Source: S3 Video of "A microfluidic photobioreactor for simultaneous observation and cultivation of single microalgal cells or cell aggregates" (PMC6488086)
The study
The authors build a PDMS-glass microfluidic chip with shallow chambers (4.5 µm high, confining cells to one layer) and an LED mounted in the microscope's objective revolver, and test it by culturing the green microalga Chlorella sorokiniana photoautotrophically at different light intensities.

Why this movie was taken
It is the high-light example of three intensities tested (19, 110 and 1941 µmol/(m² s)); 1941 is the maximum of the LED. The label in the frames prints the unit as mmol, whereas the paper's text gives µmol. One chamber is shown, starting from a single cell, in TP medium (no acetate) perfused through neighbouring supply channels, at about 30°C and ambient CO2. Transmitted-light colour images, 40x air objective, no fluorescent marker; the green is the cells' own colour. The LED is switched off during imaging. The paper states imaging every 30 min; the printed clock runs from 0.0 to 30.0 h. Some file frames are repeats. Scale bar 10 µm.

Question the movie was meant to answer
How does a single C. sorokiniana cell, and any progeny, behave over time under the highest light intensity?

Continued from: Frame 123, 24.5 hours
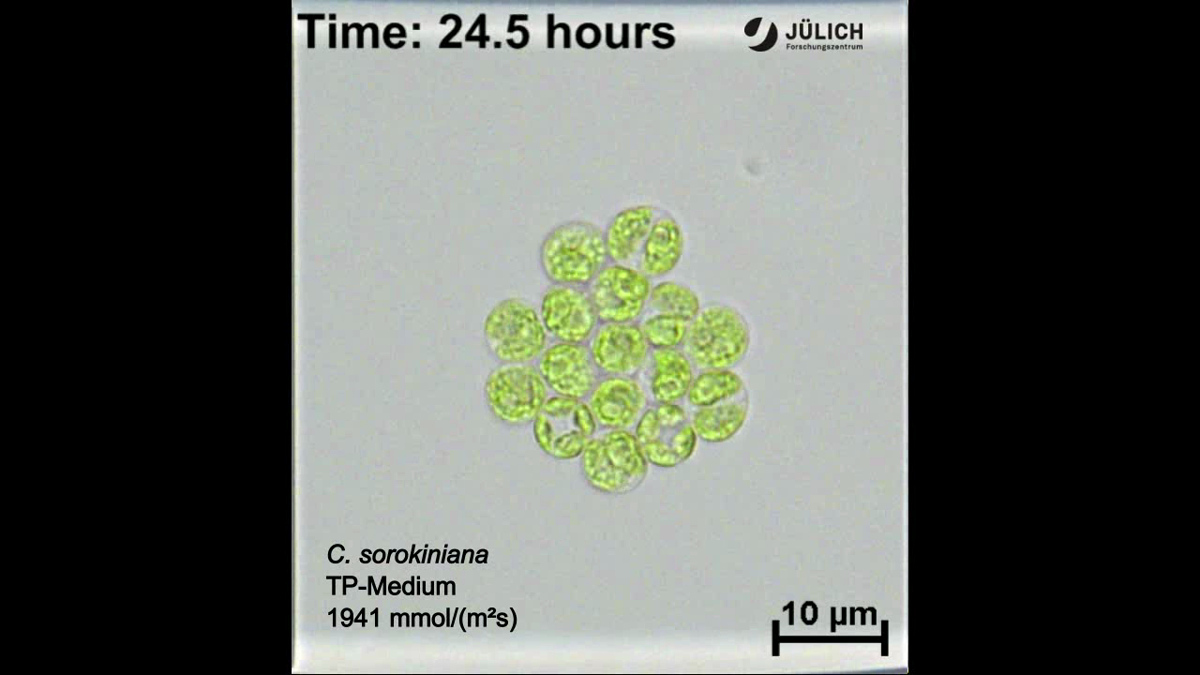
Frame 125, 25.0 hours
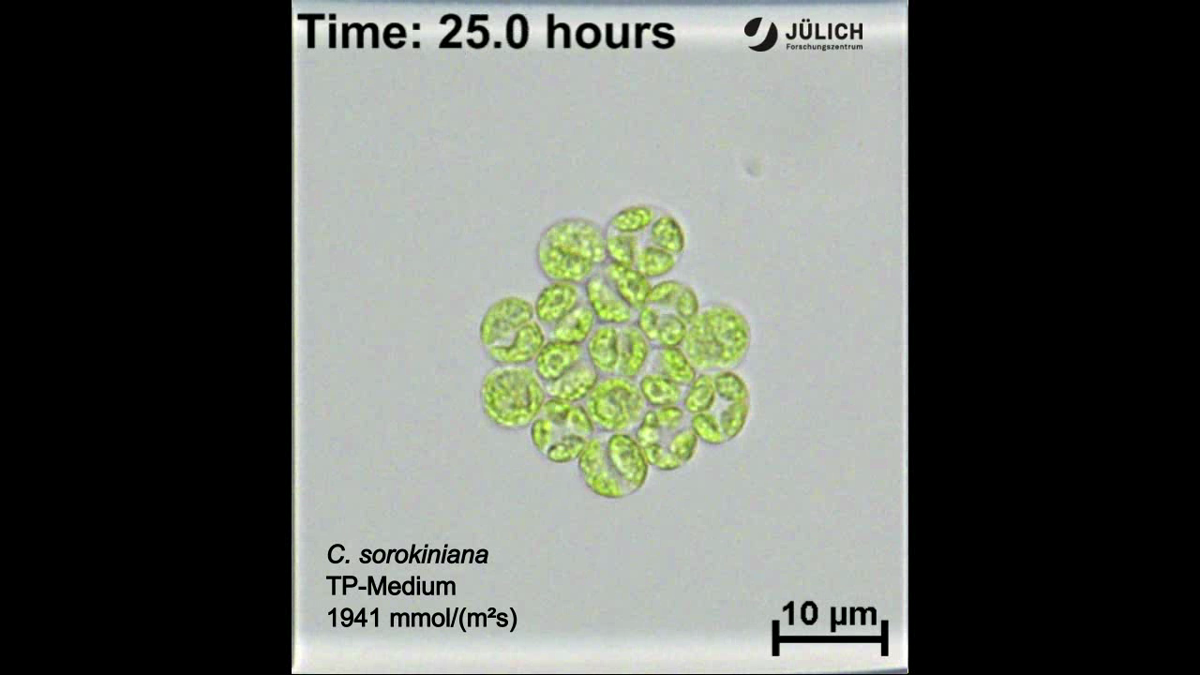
Multiple fission now sweeps through most of the second generation: seven more sisters split their chloroplasts within half an hour, bringing the total to about 12 of 16. With the growth light essentially continuous, no day-night cue explains this near-synchrony. It probably reflects the sisters' shared birth and similar growth.

Five of the seven newcomers are inner cells, including the small dense one, which divides at only about 4.5 to 5 µm. Two rim cells near 6 µm remain undivided, with one other rim cell and one inner cell. Crowding may have limited inner growth, but it has not blocked entry into division. These small cells may have passed a minimum commitment size and will probably yield fewer daughters than the founder's 16.

The top cell, the lower outer flank cell and the inner cell that split at 24.5 hours advance from two bodies to about four. The two leaders now show roughly five or six, so their third round has probably begun, although no clean eight-body stage is seen. The partitioned bodies remain green, and no daughters have been released.

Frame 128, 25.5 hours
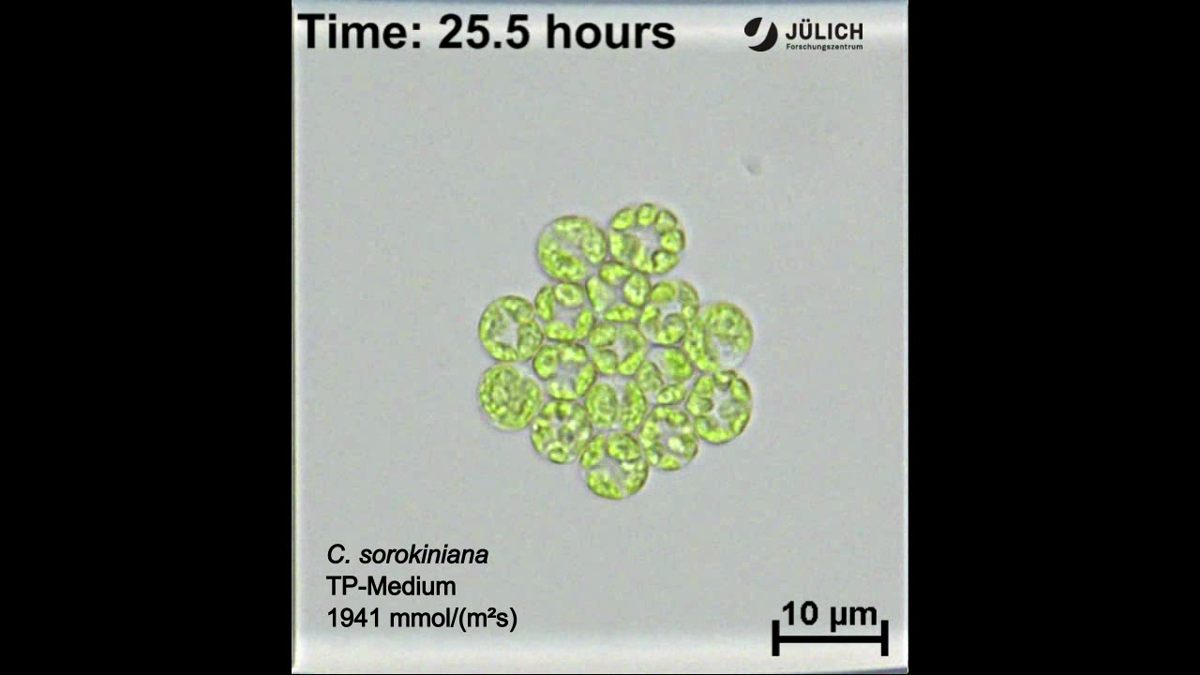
The second generation is now running through repeated division rounds, about one every half hour, with almost no widening of the mothers. The top cell goes from four green bodies to about eight, ringed around a clear centre, and the lower outer flank cell does much the same. The two leaders also reach about eight, with bodies now filling their middles, although overlap blurs the counts. Most two-bodied sisters advance to about four, including the small dense cell, so small size has not stopped it at two. Rounds this quick leave little time for growth between them, so the daughters are probably dividing up material stored in G1.

The upper rim cell and the last undivided inner cell now split in two, bringing the total to about 14 of 16. The large rim cell opposite opens a clear pocket and may be splitting; the remaining rim cell shows no clear partition. All stay green, so intense light still permits division, and none has released daughters.

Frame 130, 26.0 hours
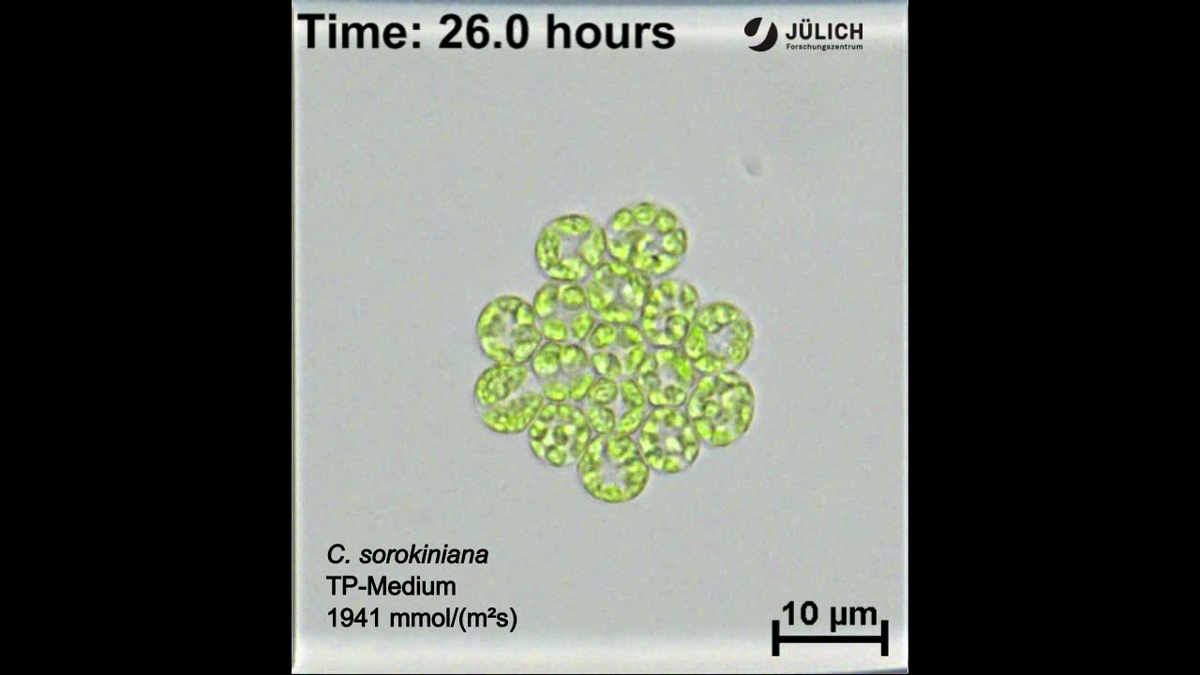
All 16 sisters have now entered multiple fission. The last undivided rim cell splits into two green bodies across a clear wedge, and the rim cell opposite, which had only a clear pocket, now holds about four, so it was indeed splitting at 25.5 hours. First splits therefore spread over 2 to 2.5 hours of a roughly ten-hour cycle: sisters born together keep a loose common schedule. One of the larger cells splits last, again showing that size alone does not set timing.

The upper rim cell and a late inner cell advance from two bodies to about four. In the top and lower outer flank cells, bodies begin to fill the clear centre, as in the founder before its 16 daughters, so a fourth round is possible. The leaders change little: about eight bodies ring each, with one to three more in the middle. Several inner cells stay near four with rounder bodies, so my half-hourly pace is not universal. They may be pausing, finishing division with fewer daughters, or building walls. Green persists, and no daughters are released.

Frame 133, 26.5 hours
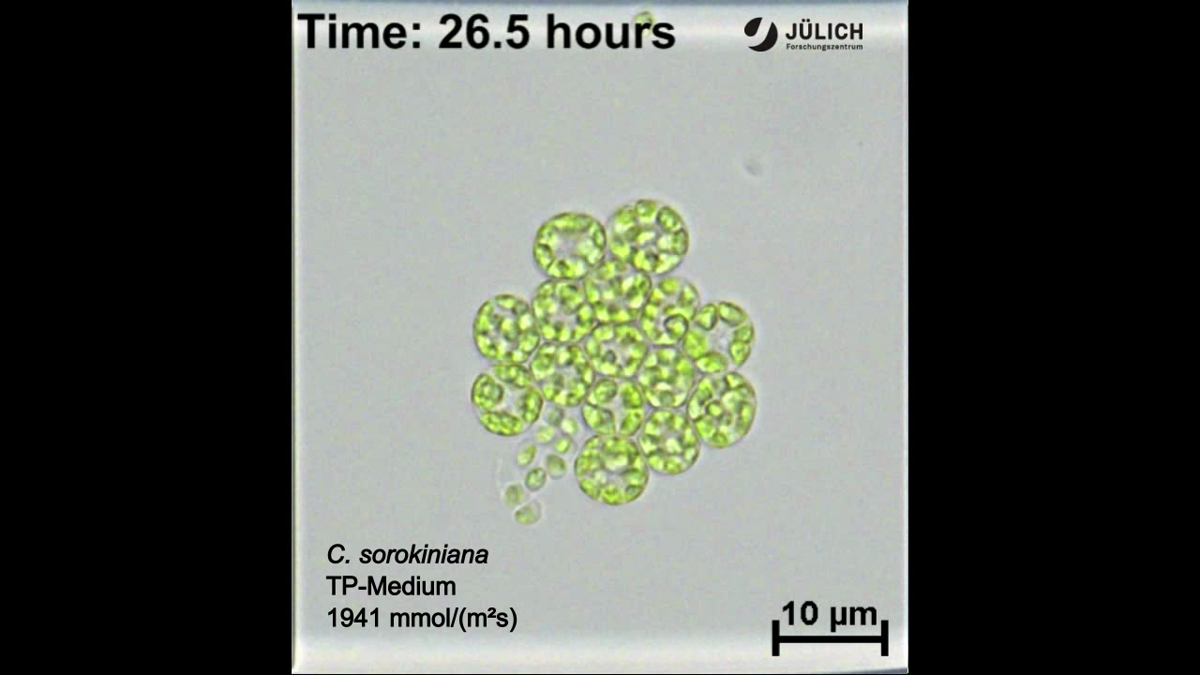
The first second-generation mother has hatched: one of the two leaders, the first to cleave, releases its autospores about three hours after its cleft appeared, close to the founder's 3.5. At least nine small green cells trail outward from its former place, with a thin film beside them that is probably torn mother wall. The other leader is still closed, so release is only loosely timed too.

These autospores are only about 2 µm across, smaller than the founder's 2.7 µm daughters. Their combined volume falls well short of the mother's, so some are probably hidden or displaced, and 16 small daughters are possible rather than the eight I predicted. A green body newly at the chamber margin could be one, but its origin is unseen. They look paler, perhaps just because they are thin.

Several inner sisters advance from about four bodies to eight or more, so my suggestion that they were stopping at four was wrong. The last-splitting rim cell reaches about four. One inner cell stays near four, with fine lines between its bodies that may be new walls.

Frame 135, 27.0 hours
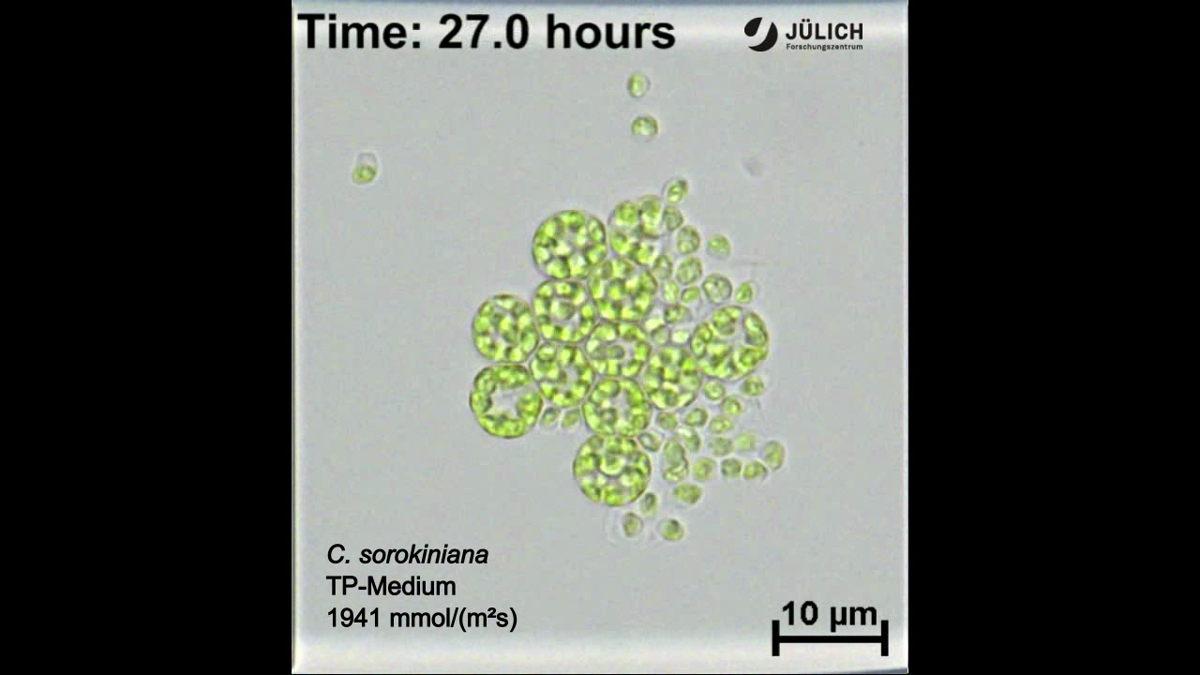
Hatching spreads through the second generation: four more mothers have opened, making five of 16. The second leader, the lower outer flank cell and one inner cell are replaced by loose small green autospores, some beside faint filmy strands. The top cell appears caught mid-release, with some daughters still packed at its site. Both leaders and the top and flank cells were among the first to split, so release broadly follows the order of division.

Roughly 40 autospores are now free, mostly 2 to 2.5 µm across and still green, so hatching continues under full light. All but two of the first clutch have left their site, and three single cells lie far from the colony. Lacking flagella, they were probably carried by flow, while the closed mothers, wider than the chamber is high, stay wedged. Lost cells prevent reliable counts per mother.

The inner cell near four now holds about eight, so its fine lines were probably not final walls. The upper and lower rim cells also gain bodies.

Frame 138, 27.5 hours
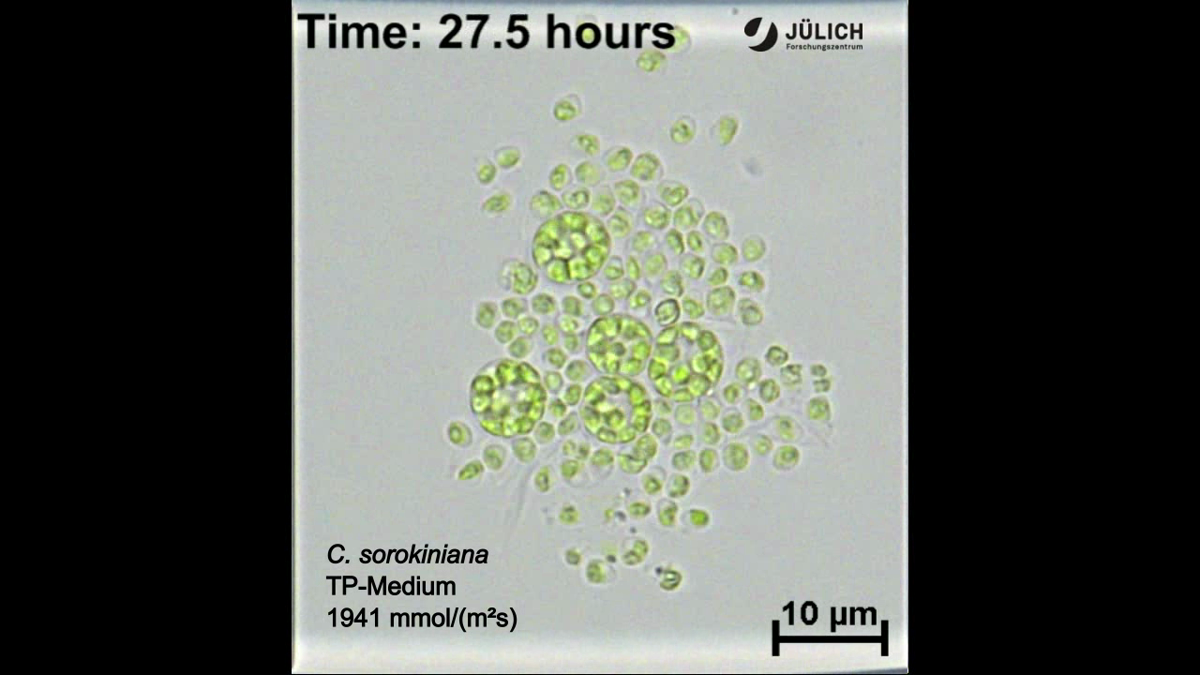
Hatching now sweeps through the second generation: six more mothers open and the top cell finishes its release, leaving only five of 16 closed. This burst follows the clustered plastid splits of 24.5 to 25.0 hours by roughly 2.5 to 3 hours, so division and wall opening probably run on a linked timetable. The closed mothers include all four of the latest to split, which supports that order. One of them, the last to split, advances from about four green bodies to at least eight, and the upper rim cell's bodies become distinct.

Roughly 110 autospores are now visible, mostly 2 to 2.5 µm across. That is about ten per opened mother even with cells lost, so some must have produced more than eight. Filmy strands, probably shed walls, lie among them. As neighbours open, the packed colony loosens, and a large closed rim cell has apparently shifted inward. Most autospores remain green, though paler than the mothers, probably because each is thinner. A few already look abnormal: one beside a closed mother has a thick dark outline and pale centre, and some at the margin are small and granular.

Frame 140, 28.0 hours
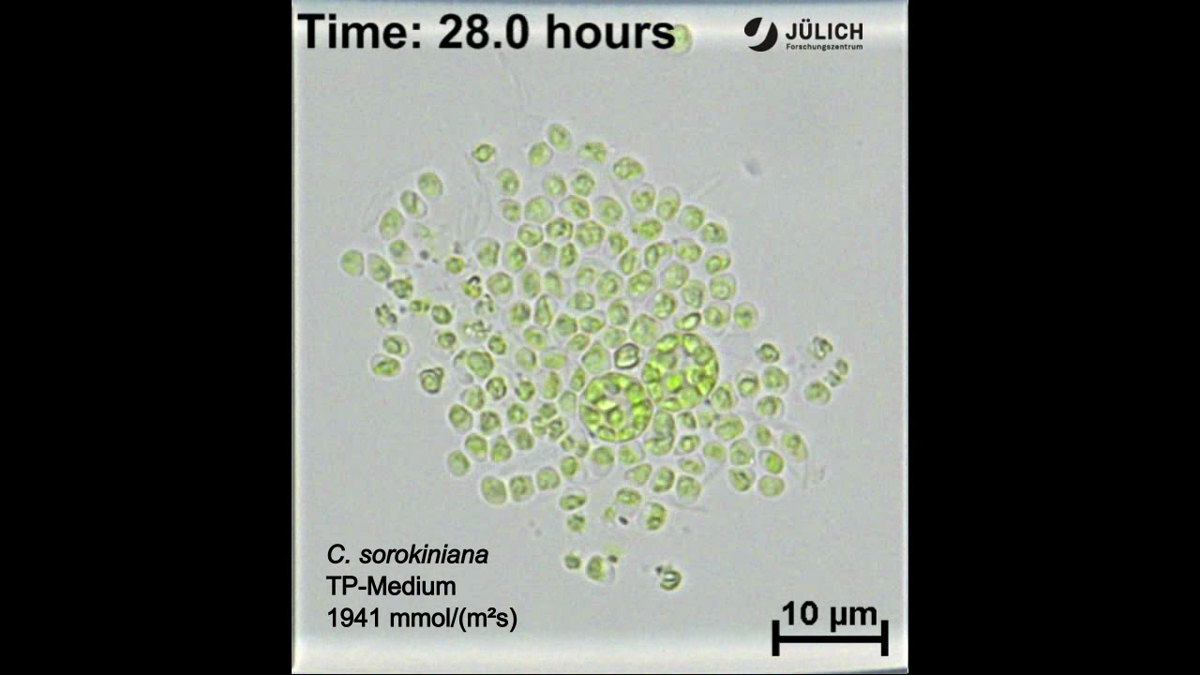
Hatching of the second generation nears completion: three more mothers open, an upper rim cell, a lower rim cell and an inner cell, leaving two of 16 closed. Most releases have now fallen within about 1.5 hours, keeping wall opening loosely synchronous. The two closed mothers touch each other and stay roughly 6.5 to 7 µm across, packed with distinct green bodies, so they are probably completing daughter walls rather than growing.

Roughly 130 to 140 autospores are visible, still mostly 2 to 2.5 µm and green, so no growth is clear yet. They spread into the spaces the mothers vacated, pressing together as a loose single layer, while several distant cells disappear, probably carried off by flow.

Beside the newly spread clutches lie filmy strands, dark granules and several pale or granular irregular bodies, and the thick-outlined cell persists beside the closed mothers. The debris may be shed walls and leftover cytoplasm, but failed or damaged daughters are possible, so intact release of every daughter cannot be assumed.

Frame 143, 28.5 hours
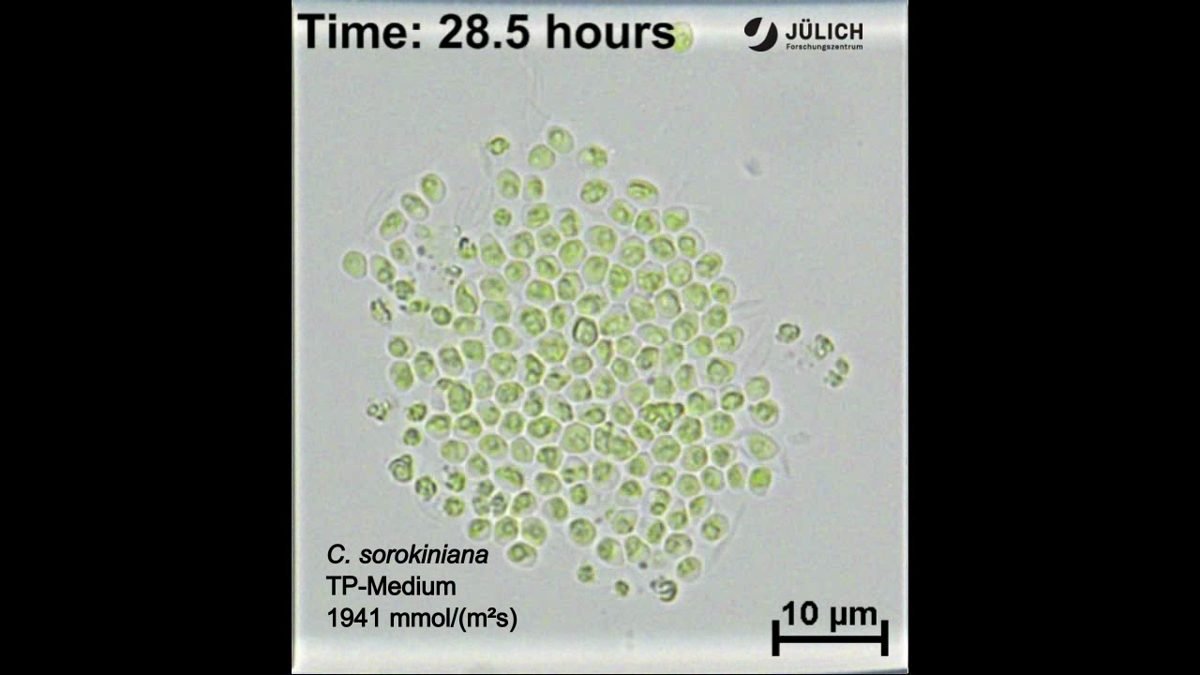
The second generation has now finished hatching: the last two closed mothers have opened, so all 16 sisters have completed multiple fission under the brightest light. Releases spanned about two hours, matching the spread of first plastid splits, so division and wall opening kept roughly the same interval. One founder has thus passed through two full cycles, the first 14.5 hours from the start of the film and the second 12 to 14 hours.

Roughly 150 autospores remain in view, below the 256 expected if every mother made 16. Washed-out cells explain part of this, but smaller mothers probably also made fewer daughters. The last clutches fill the mothers' places, and neighbours shift until most cells press into a polygonal single layer. Many are now near 2.5 µm, so early growth may have begun, though flattening by contact could contribute.

Most autospores stay green. An unseparated green clump persists, and small, dark, granular bodies have become more numerous, about 20, mostly along the rim, including a lower stretch where the cells half an hour earlier were nearly all smooth and green. Either daughters deteriorated within that half hour or the last releases pushed damaged ones outward; light as the cause is unproven.

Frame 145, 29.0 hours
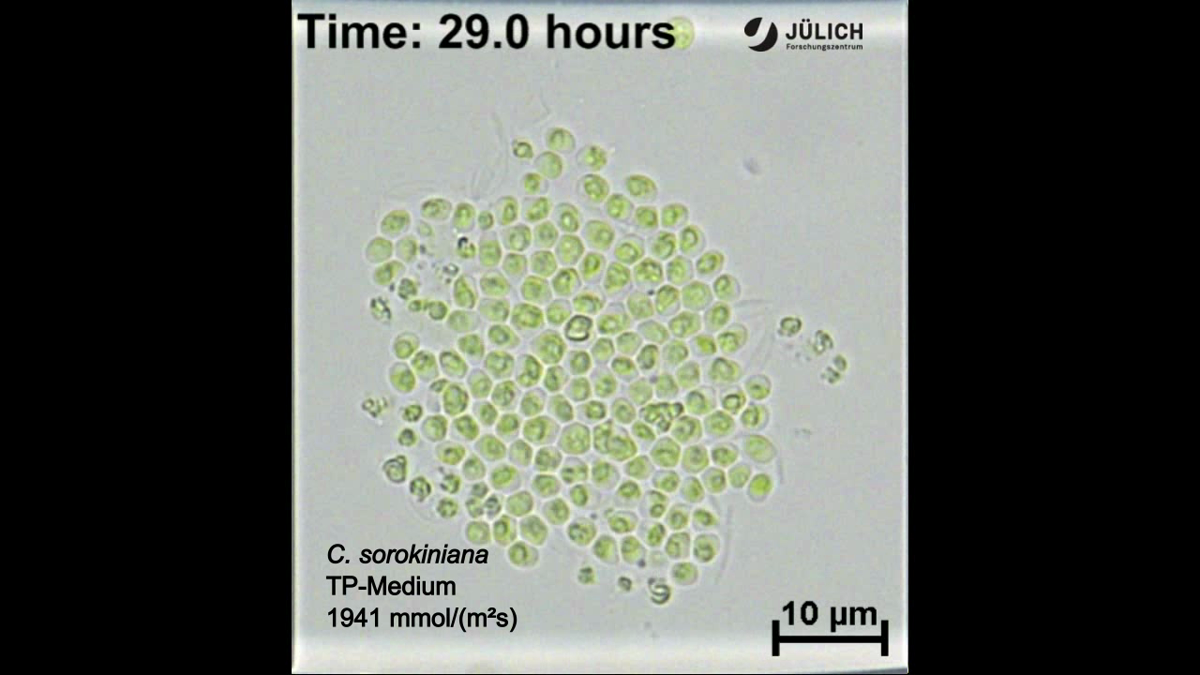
The third generation is in early G1, and the packed interior has begun to expand slowly. Most of its cells remain green and about 2.5 to 2.8 µm across, and the area occupied by the same neighbouring cells grows by about 5 percent in half an hour. With their walls already in contact, growth fits this better than loosening, though a little loosening cannot be excluded. The founder and its daughters also enlarged slowly at first, so this pace need not mean photoinhibition.

The rim meanwhile rearranges: a loose arc of cells moves inward and gaps narrow. Growth pressure cannot explain an outer edge that draws in; weak flow or adhesion is more likely.

A minority looks increasingly abnormal. Small, dark, granular bodies, mostly at the rim, stay near 2 µm or less, and some have lost green, notably in the detached group. The unseparated clump persists, and one inner cell keeps a thick dark outline around a pale centre. These may be failed divisions or dying daughters. Intense light could contribute, but healthy-looking neighbours receive nearly the same dose, so unequal inheritance or hatching damage remains possible.

